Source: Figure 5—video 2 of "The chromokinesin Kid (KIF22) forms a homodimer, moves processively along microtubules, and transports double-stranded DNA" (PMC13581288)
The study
The authors purify full-length, truncated and chimeric kinesins and watch them on microtubules in vitro by TIRF microscopy, to test whether Kid works as a monomer or a dimer and which regions matter for its motility.

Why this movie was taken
It is the comparison construct for a chimera joining the KIF1A motor domain to the neck linker and coiled-coil region of Xenopus Kid. KIF1A(1-393)LZ is a KIF1A fragment with a leucine zipper, an artificial dimerization domain. No cells are present: purified motors are added with 2 mM ATP to taxol-stabilized pig-brain microtubules fixed to glass. A single panel is shown in magenta, presumably the fluorescent motor; the text does not name its tag. No separate microtubule channel is evident in the two frames seen, and there are no printed labels, clock or scale bar. Field 30 × 7 µm (about 0.11 µm per pixel). Recorded at 10 frames per second, played at 25; many frames in the file are repeats.

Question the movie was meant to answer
How do individual fluorescent KIF1A(1-393)LZ particles behave on microtubules: do they move, and if so how fast, how far and how steadily?

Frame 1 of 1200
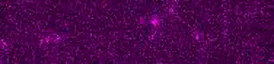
The system is a purified motor on a fixed track. KIF1A(1-393)LZ carries the kinesin-3 motor domain, which hydrolyses ATP and binds tubulin, and a leucine zipper that holds two motor domains together. In other work, KIF1A dimers walk toward the microtubule plus end in 8 nm steps, one head holding on while the other swings forward. They typically cover 1–2 µm per second over several micrometres, helped by the lysine-rich K-loop, which is attracted to tubulin's acidic tails. At 2 mM ATP, nucleotide should not limit stepping. TIRF excites only fluorophores near the glass, so a motor held on a microtubule appears as a spot, while freely diffusing motors mostly blur into background. The test is whether this enforced dimer runs steadily, giving a reference for the chimera with Kid's neck linker and coiled coil.

At this moment a few motors are probably engaged: one distinct bright spot lies mid-field, with fainter ones nearby and a dim patch about 2 µm long to its left. Stepping at 1–2 µm per second would smear a motor only 0.1–0.2 µm in 100 ms, so that patch is more likely several motors along one track, or compression blur. The microtubules are unseen, and one frame cannot separate walking from stationary binding.

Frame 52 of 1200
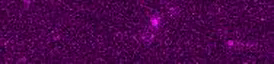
KIF1A(1-393)LZ dimers are walking processively along one shared track, while other particles on and beside it never advance. One motor appears just behind the pinned mid-field particle, passes beneath it and covers about 5 µm rightward before it is lost. Others advance about 4 µm the same way on the same gently curved line, one far to the left and one far to the right. One microtubule therefore probably crosses the field with its plus end to the right, the direction I call downstream. The left patch resolves into one walker and one particle that barely shifts, supporting several motors over blur.

The brightest particle stays within its own width. With ATP plentiful, it is probably an inactive motor or aggregate stuck to a microtubule or the glass, so the earlier idea that the visible spots were engaged motors should not include it. A fainter neighbour beside it and another particle on the track just beneath it are also fixed from the start.

Far downstream, a bright motor enters on a steeply angled line and meets the main track, probably by walking a second microtubule that crosses it.

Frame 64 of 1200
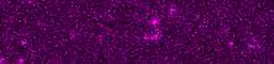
Walking KIF1A(1-393)LZ dimers now outnumber the particles that do not advance. Upstream, one motor moves rightward by nearly 2 µm. If every file frame is a separate 100 ms exposure, that is about 1.5 µm per second, close to the 1.4–1.5 µm per second reported for leucine-zipper KIF1A dimers of this length (PMC9871336, PMC11669854); repeated frames would change this. Downstream, two faint motors continue toward the field edge.

The motor that came in on the steep line holds for about ten file frames where its path meets the main track, and then signal begins to stretch away along the steep line. It was probably delayed by the crossing microtubule rather than inactive.

Below the pinned particle, two motors arrive from upstream and overlap the particle already fixed on the track, which makes a patch 1–2 µm long that brightens with little net shift. On a separate track near the lower field edge, one motor stops about 2.5 µm in from the edge while another enters behind it. The pinned particle and its neighbour stay put.

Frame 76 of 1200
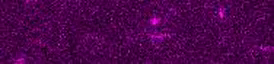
The KIF1A(1-393)LZ motor that paused at the crossing now walks on along its steep microtubule, moving nearly 2 µm away from the main track, and the signal left at the crossing fades. So the pause was temporary: a motor can pass a crossing filament, probably by waiting or by stepping to another protofilament. Its steep path, across the direction of the other runs, also argues against flow over the glass.

On the main track, the upstream motor advances about 1.9 µm and the downstream pair continues into the right field edge. On the separate lower track, the second motor walks nearly the full distance from the edge toward the place where the first one stopped. These steady, same-direction advances look like stepping rather than diffusion.

Below the pinned particle, the arriving motors stay merged with the fixed particle for about 12–15 file frames, first as a compact spot, and then signal spreads downstream as at least one begins to leave. They may have been held up briefly beside that particle. The pinned particle and its neighbour remain.

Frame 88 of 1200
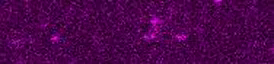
A KIF1A(1-393)LZ dimer now steps clear of the fixed particle below the pinned one and advances about 2.3 µm downstream along the main track, as a compact, bright leader. The fixed particle stays behind it, so the patch was a mixture of moving and immobile motors. Another motor appears about 0.8 µm upstream of that particle, ready to follow.

Upstream, one motor moves about 1.7 µm the same way, and a faint one enters from the left field edge and follows it by about 1.5 µm. The similar distances fit uncoupled dimers, each stepping at its own ATP-driven pace.

The motor on the steep microtubule reaches the upper field edge, completing its walk away from the crossing. Its path shows that not every track here is parallel to the main one, so plus ends need not all face right.

The brightest particle remains pinned despite plentiful ATP. On the lower track, the signal at the halting site dims, by detachment or bleaching.

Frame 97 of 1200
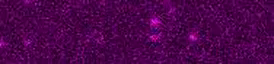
Four KIF1A(1-393)LZ motors are probably running in parallel. Upstream, one advances about 1.3 µm before becoming too faint to follow, and the motor behind it covers roughly 1.6 µm. Downstream of the pinned particle, the leader adds about 1.3 µm along the same line. The fourth, which had just appeared behind the fixed particle on the track, reaches that particle, overlaps it and begins to emerge on its far side without an obvious stop. Their similar progress fits uncoupled dimers stepping at one ATP-driven pace.

The fixed particle itself has not moved, which explains why the combined spot seems to hold still while its neighbours pull away. So it does not strictly block the track: a walking dimer can pass it, perhaps by using a neighbouring protofilament, or because the particle sits beside the track rather than on it.

The pinned particle and its fainter neighbour also stay put, and another motor appears at the left field edge. The motor on the steep microtubule is gone, having left the field.

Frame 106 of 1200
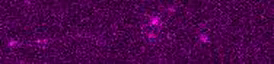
At least four KIF1A(1-393)LZ dimers are probably stepping at once. The motor that had just appeared at the left field edge stays visible and moves about 1.1 µm in small, same-direction advances, as expected of a dimer that keeps one head attached while the other steps. The fainter motor ahead covers about 1.4 µm. Ahead of that, a spot appears where the motor lost in the last interval should be at its former pace, so it probably dimmed rather than detached.

The leader downstream of the pinned particle adds about 1.3 µm along its line. Behind it, the motor that had reached the fixed particle moves clear of it and walks on by about 1.2 µm. The similar distances on separate stretches fit motors walking independently at a comparable pace.

The fixed particle below the pinned one remains where it was, at nearly unchanged brightness. The pinned particle and its fainter neighbour stay put too, so 2 mM ATP does not set every particle moving.

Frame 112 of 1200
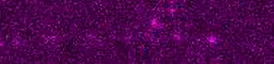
Four or five KIF1A(1-393)LZ dimers are probably walking at once, all toward the same end. The leader downstream of the pinned particle stays visible and advances about 0.8 µm without reversing, as expected if its two heads take turns holding the track. The motor that passed the fixed particle follows on the same line and also covers about 0.9 µm, keeping a gap of nearly 4 µm. That equal pace suggests neither motor is obstructing the other, and passing the fixed particle did not leave the second one slower.

Upstream, the front motor of the earlier pair advances about 0.9 µm, the one behind becomes harder to follow, and a fainter motor farther ahead moves a similar distance. Another motor reaches the left field edge.

The fixed particle below the pinned one flickers but stays. The pinned particle and its fainter neighbour remain stationary.

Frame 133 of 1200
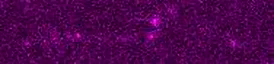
The leading KIF1A(1-393)LZ motor keeps running and adds about 2.4 µm along its line without a clear reversal. If the earlier links are right, its total run from beneath the pinned particle is now nearly 9 µm. A run that long needs one head to stay bound through about a thousand steps, which is what the zipper dimer and K-loop would favour. Midway it dims and slows, covering only about 0.3 µm in six file frames, and then brightens and resumes its pace. Two upstream motors keep moving by 0.7–0.9 µm over the same frames, so this is probably a brief pause of that one motor rather than repeated frames.

The motor at the left edge moves about 2.9 µm, and another ahead covers about 3 µm. The runner behind the leader is lost after a further 1.1 µm, by detachment or bleaching.

The fixed particle below the pinned one is still there, and a faint motor arriving from upstream overlaps it and brightens the spot. The pinned particle has not moved.

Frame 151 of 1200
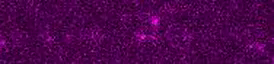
The leading KIF1A(1-393)LZ motor continues its run, adding about 2.9 µm at a nearly constant pace and never clearly reversing. If the earlier links hold, it has now covered almost 12 µm and is within roughly 1.6 µm of the field edge, so the field may cut off its run before the motor lets go. Its signal becomes dim and broad near the end.

Upstream, the rear motor advances about 2.4 µm, while the front motor fades after about 1.5 µm. Another motor enters at the left edge, so the track keeps being used.

The fixed particle below the pinned one remains, and a new walker appears about 1.4 µm upstream and moves toward it. Almost 4 µm downstream of the fixed particle, another particle binds on the main track without advancing, so not every binding event starts a run. The pinned particle and its neighbour are both still in place.

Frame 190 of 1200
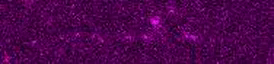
A KIF1A(1-393)LZ dimer walks straight past the fixed particle below the pinned one. It comes from about 1 µm upstream, overlaps that particle and continues in steady advances, covering about 5 µm until it overlaps the second stationary particle farther downstream. So a bound particle on or beside the track does not stop every motor. A motor could step sideways to a neighbouring protofilament, which this resolution cannot show.

Upstream, one motor advances almost 5 µm without a clear reversal. The motor that entered behind it covers only about 3.5 µm over the same interval, so it is stepping at roughly two-thirds of that pace. Since both share the ATP supply and probably the microtubule, the slower one may be a partly damaged dimer or on a more hindered protofilament.

The long-running leader reaches the right field edge after more than 12 µm, if all links hold, so the field probably cut its run short. Another motor approaches the fixed particle, and one enters the lower track. The pinned particle and its neighbour remain.

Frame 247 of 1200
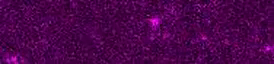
KIF1A(1-393)LZ dimers now pass the fixed particle below the pinned one in a procession. One walks from it for about 8 µm downstream in steady increments without a visible reversal. The motor ahead covers more than 8 µm, despite one dropout, and is close to the right edge, so the field probably cuts its run short too. A third follows the first about 2 µm behind, and a fourth covers about 6 µm, both passing through the fixed particle. Neither the fixed particle nor the stationary one downstream holds them for long, so bound particles leave room to pass. The downstream stationary particle finally disappears.

Upstream, the slow motor moves only another 2.1 µm, at about half the pace of the runners ahead, and is then lost. Another particle binds nearby and does not advance.

On the lower track, motors walk in from the edge and halt about 2.5 µm in, where others halted earlier. This repeated stop suggests an obstacle or the microtubule's plus end. The pinned particle and its neighbour stay.

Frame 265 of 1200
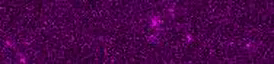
KIF1A(1-393)LZ dimers keep stepping along the track downstream of the pinned particle, while the separate lower track stops another motor. The motor that had just reached the right edge leaves the field. Behind it, two motors advance about 2.6–2.8 µm without a clear reversal, and a third moves about 2 µm, although it is too faint to follow midway. Their similar pace again fits uncoupled, ATP-driven walking by separate dimers.

The lower motor covers about 0.9 µm early, then barely advances while the others continue, so repeated frames cannot explain its slowing. It stops where earlier motors stopped, about 2.5 µm in from the field edge, which favours an obstacle or the microtubule's plus end over a faulty motor. Another particle binds near the left edge of the main track.

The fixed particle below the pinned one stays as walkers leave it behind. The pinned particle and its neighbour do not advance either, despite plentiful ATP.

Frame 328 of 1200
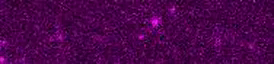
KIF1A(1-393)LZ shows very different behaviours along the same track. Downstream, two runners reach the right field edge, and the motor behind them walks about 7 µm, despite a dropout, then halts near the edge without releasing. Upstream of the pinned particle, another dimer walks about 5.5 µm. Near the left, one particle creeps only about 1.6 µm, at roughly a fifth of the usual pace, while a normal motor enters behind it and closes the gap. The creeping one is probably a damaged or partly blocked dimer.

The fixed particle below the pinned one disappears abruptly in place, after sitting there since the first frame. A one-step loss without a run fits bleaching of a single dye or detachment.

On the lower track, the earlier spot goes, another appears about 1.2 µm behind and advances to nearly the same position, barely moves, then disappears as a further motor enters. Recurrence favours a local cause, probably an obstacle or the microtubule's plus end. The pinned particle and its neighbour remain.

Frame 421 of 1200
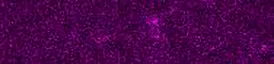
A fast KIF1A(1-393)LZ dimer catches the creeping particle on the left stretch of the track. The two merge and move slowly together for about ten file frames, then a single motor leaves at full pace and walks about 9 µm. So the slow particle probably held the fast one up until one of them stepped aside or let go; which one left cannot be told.

Other motors make long runs. One waits at the left edge, then walks about 11 µm, and a second follows it for about 8 µm at the same pace. The motor upstream of the pinned particle passes beneath it and goes on, covering about 13.5 µm with short dropouts and no reversal. The motor halted near the right edge resumes and leaves the field, so its stop was a pause. These runs fit two heads alternating so that one stays bound.

The lower track stops another motor at the usual place, and it then vanishes by detachment or bleaching. The pinned particle and its neighbour remain.

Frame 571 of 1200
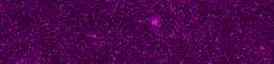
KIF1A(1-393)LZ dimers make their longest runs so far. The motor that waited at the left edge walks another 18 µm to the right edge, so one dimer probably crossed the whole 30 µm field. A brighter one starts just upstream of the pinned particle and covers about 14 µm without a pause. For comparison, other work gives a mean run of about 6 µm for a similar zipper dimer, and longer runs of KIF1A in low-salt buffer (PMC9871336).

Below the pinned particle, passage is not always free. One motor walks about 8 µm, pausing once on the way, then stops there for nearly 30 file frames, although the fixed particle was lost from this site earlier. A second motor walks up to it, the signals merge, and one motor leaves at the normal pace. The stop at the same place suggests a local feature of the track, such as a lattice defect, that only some motors feel.

The lower track again halts motors about 2.5 µm in from the edge, fitting an obstacle or plus end. The pinned particle becomes slightly dimmer but persists, favouring several dyes.

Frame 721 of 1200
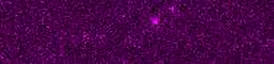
Only a few KIF1A(1-393)LZ dimers are walking now, but their runs are still long. The motor released below the pinned particle covers almost 9 µm more and is lost about 1 µm short of the right edge. Another starts upstream and walks about 8 µm, passing below the pinned particle without stopping there, so whatever held an earlier motor at that place does not stop every dimer. Then the track is nearly empty for a time, apart from a short run at the left edge and a brief binding that does not advance. Late on, a new motor enters at the left edge and walks almost 10 µm at the usual pace.

At the halting site on the lower track, signal disappears early and does not return. Fewer motors are landing or still fluorescent. Those that do walk keep the usual pace, so the lull probably reflects fewer visible motors rather than failing ATP supply.

The pinned particle and its fainter neighbour stay in place, both visible throughout.

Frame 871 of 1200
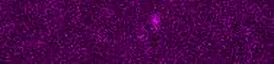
KIF1A(1-393)LZ traffic recovers with three long runs on the main track. The motor already on the left walks on, faint for part of the way, passes below the pinned particle and reaches about 16 µm farther along before it is lost; with its earlier stretch, the run is about 26 µm. A bright second motor follows over about 16.5 µm, and a third starts farther left and covers about 12 µm, ending just upstream of the pinned particle. The bright motor can be followed almost continuously from the left to well past the pinned particle, so these stretches belong to one long microtubule or closely aligned ones.

Downstream of the pinned particle, another particle binds and stays put, then vanishes shortly before the first runner passes the same place, so the two are separate molecules.

On the lower track, one motor walks to the halting site and is gone soon after. The pinned particle stays, while its fainter neighbour, present since the start, is lost in one abrupt step without moving, as expected for bleaching of one dye or detachment.

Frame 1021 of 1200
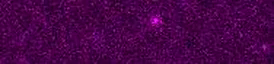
KIF1A(1-393)LZ gives one of its best-supported long runs. The motor I left just upstream of the pinned particle passes beneath it and travels nearly 15 µm to the right edge at a constant pace; with its earlier run it covered over 26 µm, and the field cut it short. One dimer stepping without long pauses, its zipper-joined heads engaged in turn, is the simplest reading.

A second motor follows the same line for about 19 µm. It stops for roughly eight file frames once it is well past the pinned particle, then resumes at its former pace, so a pause need not end a run.

A third motor also walks steadily for about 11 µm, but at only slightly more than half that pace. It is on the same line and in the same ATP, so its slowness probably lies in the motor itself, such as a damaged head, or in the protofilament it follows. A further motor enters at the left edge.

On the lower track, a motor arrives and halts at the usual place, again fitting an obstacle or microtubule end. The pinned particle stays.

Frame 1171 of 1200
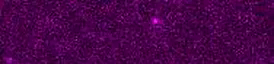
Another KIF1A(1-393)LZ dimer makes a long, steady run. It starts upstream of the pinned particle, passes beneath it without stopping and covers about 19 µm before it is lost short of the right edge. It can be followed almost continuously, so replacement by other motors is unlikely, and it fits a zipper-joined dimer stepping at the same pace as most earlier runners. The motor that paused in the last interval walks out of the field.

The slow motor adds nearly 4 µm, keeping its lower pace, and is lost just after passing below the pinned particle, by detachment or bleaching. A motor that entered at the left advances about 3 µm, then about 1 µm more after a short gap.

The lower track halts motors once more: two arrive from the edge and stop at the usual place until the signal goes. A new motor then appears behind it. None has been seen to go beyond this point, which favours the microtubule's plus end. The pinned particle stays in place.

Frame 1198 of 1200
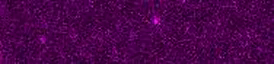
A KIF1A(1-393)LZ dimer is probably walking on the left as the movie ends, though this interval shows only a short stretch. Faint signal there advances about 1 µm rightward and is lost; another spot then appears about 1.6 µm behind, shifts forward roughly 0.8 µm and brightens, with little further advance. A second landing on the same track is the simplest reading, but the signal is close to background and the movie ends before the final hold can be judged.

The motor on the lower track disappears early without reaching the halting site, by detachment or bleaching, so it adds nothing about that site. The pinned particle dims and recovers in place once more.

Across the movie, the zipper dimer moves one way along the main track, with runs of 10–30 µm and no clear reversals, as expected for highly processive stepping. Most runners keep a similar pace; a few are much slower, some pause and resume, and some particles never move. Field edges hide the full length of the longest runs.

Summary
KIF1A(1-393)LZ joins two kinesin-3 motor domains through a leucine zipper. In other work, KIF1A dimers hydrolyse ATP and step toward the microtubule plus end, helped by the K-loop, which strengthens binding while only one head holds on (PMC9871336). Here nearly all walkers share one gently curved line across the field, probably a single microtubule, and all move the same way. Times are file frames.

From frames 1 to 112, several motors run in parallel and pass a fixed particle on the track below the brightest, pinned one. A motor on a steeply crossing line pauses at the intersection and then walks on (52–88), which argues against flow. A procession passes the fixed particle by 247; the particle itself is lost at about 307. One dimer probably crosses the whole 30 µm field (351–541), and others cover 19–26 µm later (660–1167). Traffic thins around frames 630–660, then recovers. A separate track near the lower edge halts motors at one place throughout. The pinned particle never moves, and its fainter neighbour, present from the start, is lost in one step near 757.

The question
Largely yes. Most particles move unidirectionally and steadily: typical runners cover 0.13–0.165 µm per file frame, and many run 10–30 µm, with field edges cutting several short. If each file frame is one 100 ms exposure, that is 1.3–1.65 µm per second, matching the 1.4–1.5 µm per second reported for this kind of construct (PMC9871336, PMC11669854). If alternate frames are repeats, the speed would double, which would be unusually fast for KIF1A. Some motors pause and resume, a few walk at about half pace or less, and some particles never move.

In the chimera's movie, read the same way, runners cover about 0.06–0.08 µm per file frame, roughly half this pace, also in one direction. The movie alone cannot show that moving spots are dimers.

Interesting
1. About a dozen motors walk the lower track and stop at the same place, 2.5 µm from the field edge, and none is seen beyond it (64–1160). A microtubule plus end where motors wait before releasing is most likely; an obstacle is possible. Confidence is moderate to high that the site is local, moderate that it is an end. Label the microtubules with polarity marks and map dwell times.

2. Below the pinned particle, most motors pass freely even while a fixed particle sits there, yet one stops for nearly 30 frames after that particle is gone (519–546). A lattice defect on some protofilaments could do this. Confidence is high for passage, low for mechanism. Add defined roadblocks and track motors at nanometre precision.

3. Two motors walk steadily at about half pace (147–222, 885–1067), and one creeps at a fifth of it until a fast motor catches it (275–352). Damaged heads, or a hindered protofilament, could slow them. Confidence is high that they are slower than motors sharing the track, low about the cause. Compare the speed distribution in fresh and aged protein, and with more oxygen scavenger.

